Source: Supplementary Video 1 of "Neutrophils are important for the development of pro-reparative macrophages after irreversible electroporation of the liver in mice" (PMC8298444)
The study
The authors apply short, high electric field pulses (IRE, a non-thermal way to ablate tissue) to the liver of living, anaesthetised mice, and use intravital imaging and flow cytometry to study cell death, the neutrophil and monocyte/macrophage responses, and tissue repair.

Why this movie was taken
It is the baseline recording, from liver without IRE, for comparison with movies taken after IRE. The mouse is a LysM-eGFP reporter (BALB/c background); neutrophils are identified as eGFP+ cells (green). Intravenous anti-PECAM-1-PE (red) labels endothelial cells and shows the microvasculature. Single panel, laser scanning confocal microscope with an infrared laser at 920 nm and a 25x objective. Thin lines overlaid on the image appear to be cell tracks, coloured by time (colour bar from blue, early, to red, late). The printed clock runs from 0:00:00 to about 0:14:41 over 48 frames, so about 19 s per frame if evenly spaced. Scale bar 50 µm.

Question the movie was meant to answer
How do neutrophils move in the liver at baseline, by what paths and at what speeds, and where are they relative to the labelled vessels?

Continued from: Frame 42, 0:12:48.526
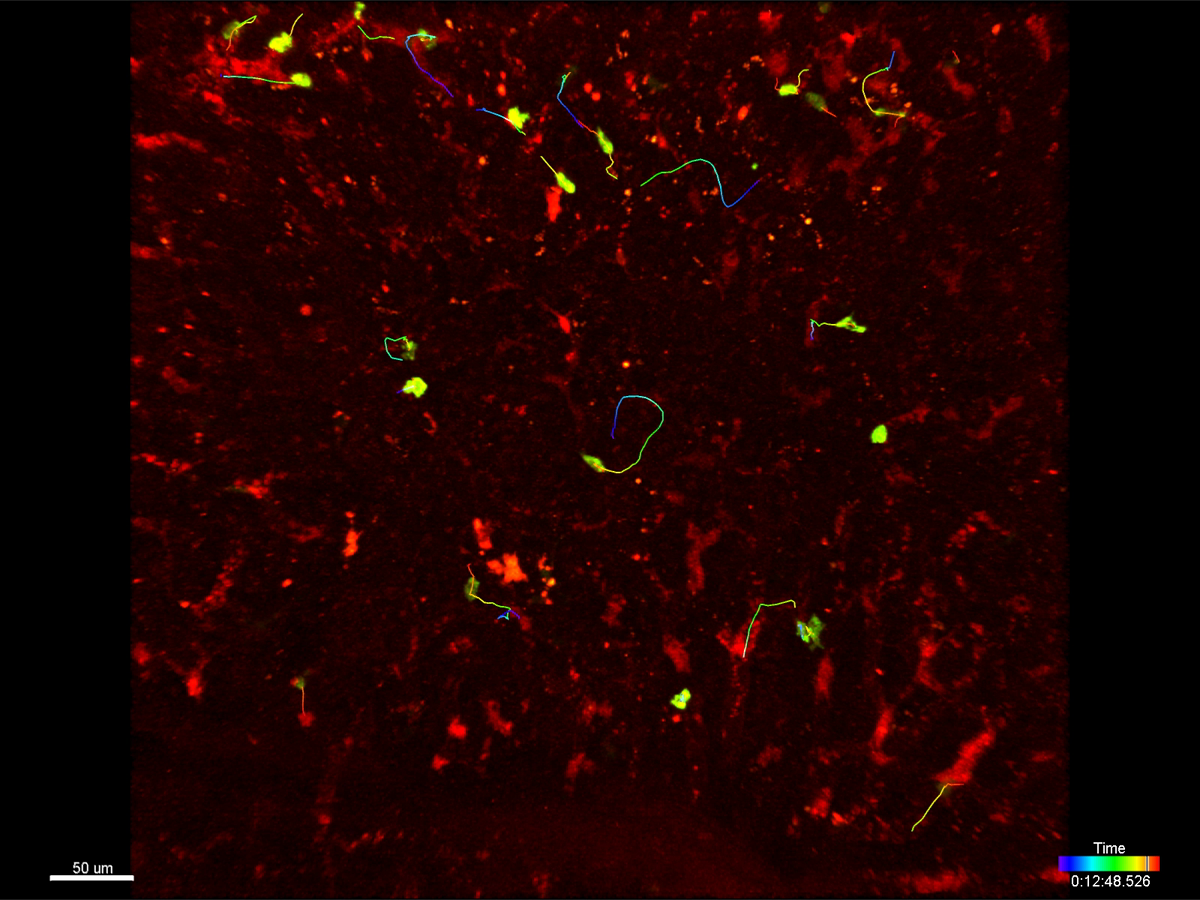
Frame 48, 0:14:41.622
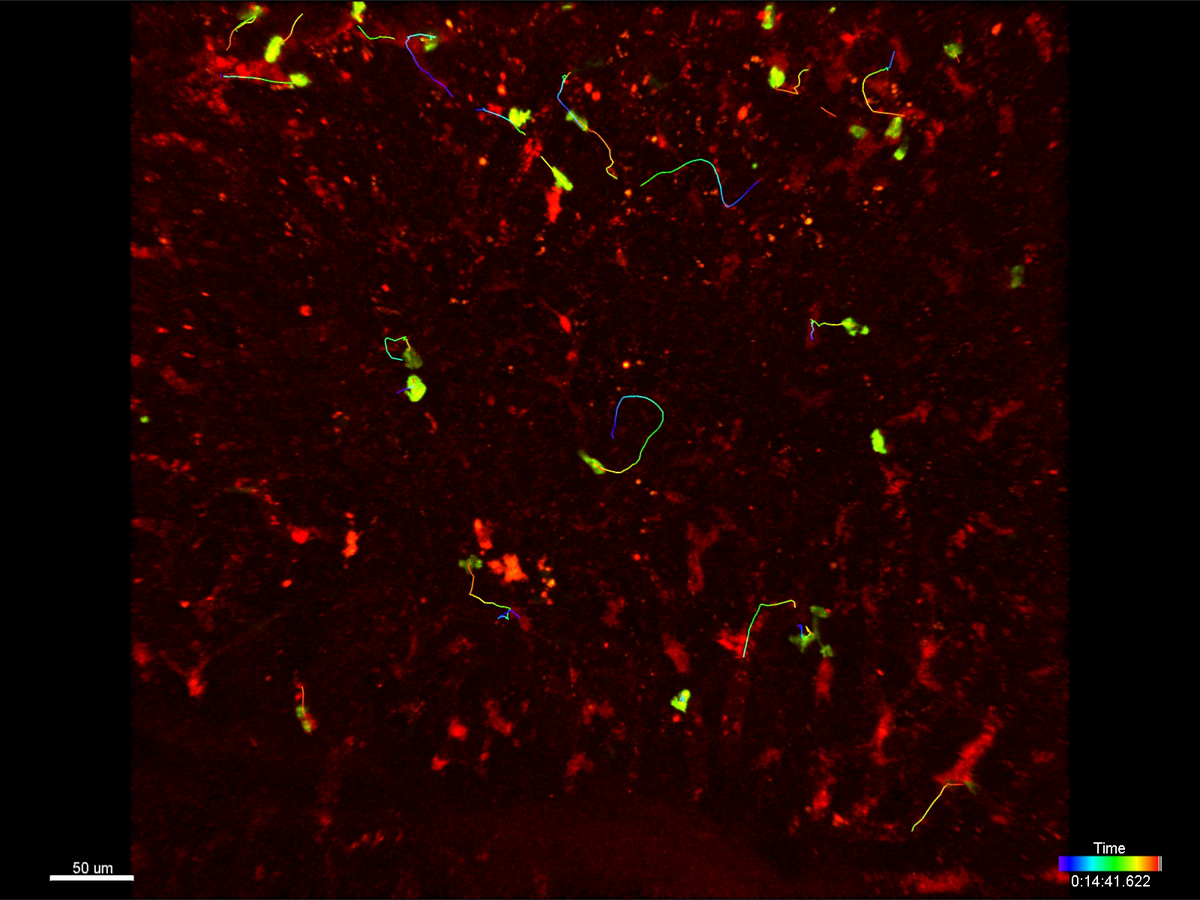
Pausing now reaches even the steadiest crawler. The looping neutrophil holds its position for almost two minutes, reshaping and pushing out a fresh tip by the end, so it is still polarised and probably still adherent. The cell that left the bright pair and the lobed cell also nearly stop.

Others keep crawling. The fast cell advances about 20 µm (10–11 µm/min) onto the route an earlier neutrophil took, strengthening the case for a shared sinusoid. A faint cell travels about 20 µm onto a PECAM-1-labelled spot, and a rounded cell elongates again. The two neutrophils that met remain in contact: one side stays compact while the other draws out into a thin-waisted dumbbell some 25 µm long, perhaps squeezing between branches.

Several neutrophils appear along the tissue edge that holds the large vessel and one deeper in, from flow or another depth. The visible number climbs from 18 to about 25, with over half near that edge. Mild irritation from surgery or imaging could contribute. Fixed autofluorescent specks keep their brightness across most of the field and brighten only modestly near that edge, so a slight shift of focus may add some cells but hardly explains them all. No cells converge on one point.

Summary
In healthy liver, flow probably delivers neutrophils into the sinusoids, where some adhere, crawl and pause. About ten scattered eGFP+ cells were present at 0:00. By 1:33 some were crawling, while one bright cell had appeared too abruptly to have crawled there in the plane; at 3:05 a second body lodged against it. Between 3:24 and 7:09, crawlers extended a front, drew in the rear and turned corners without losing polarity, and a cell that appeared on the large PECAM-1-labelled vessel moved from arrest to crawling. Speeds diverged by 9:03, from about 8 to 16 µm/min. By 10:56 cells that had only been reshaping set off, and the bright pair separated. Around 11:30 a crawler that had followed a labelled segment met a compact neutrophil and stayed in contact. The looping neutrophil covered roughly 110 µm by 12:49, yet ended only about 20 µm from its start, then paused. Several compact cells stayed put throughout. Numbers held at about ten until 9:03, then rose to about 25 by 14:42, mostly near the tissue edge that holds the large vessel, with no convergence on one point.

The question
The movie answers this partly. Movement is clear: baseline neutrophils crawl intermittently along curved, turning paths, mostly at 8–12 µm/min while moving and up to about 16 µm/min, alongside cells that stay put and reshape. The fastest sustained crawler was followed throughout, covering about 160 µm of path and 115 µm net. Location is less clear. Some crawl along PECAM-1-labelled vessels, best seen in the first three minutes and around 7:09 and 9:03, and several resting cells touch label. Others, including the looping cell, cross largely unlabelled areas. Because the label is patchy and fades, these cells could still be inside sinusoids, so the movie cannot prove where they are. Faster transit in flow is poorly sampled at 19 s per frame. Some faint cells may be out of plane, or monocytes: in this reporter only bright cells are almost exclusively neutrophils (PMC7527534).

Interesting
Neutrophil numbers rise late without injury. Surgery, imaging or antibody could mildly activate the tissue. Fixed autofluorescent specks stay nearly constant, so a large focal shift is unlikely, though a slight one near the edge is possible. The rise is clear, its cause uncertain. Longer recordings with deeper stacks, lower laser power and an isotype control would separate these.

A later crawler enters a stretch used by an earlier one (12:49 to 14:42), and the loop, about 40 by 45 µm, could encircle a small group of hepatocytes. Sinusoidal architecture, rather than chemoattractant, may set the routes. I am moderately confident; a plasma dextran showing the lumen would test it.

PECAM-1 label dims smoothly over most segments, without jumps or sideways drift, which fits bleaching, although endothelium may also internalise antibody. A few compact patches stay bright, and they alone also emit steadily in the eGFP channel, so they are more than antibody: autofluorescent material or dim eGFP+ macrophages, such as Kupffer cells, are likelier. F4/80 or Clec4F co-labelling and an unstained reporter-negative liver would help.

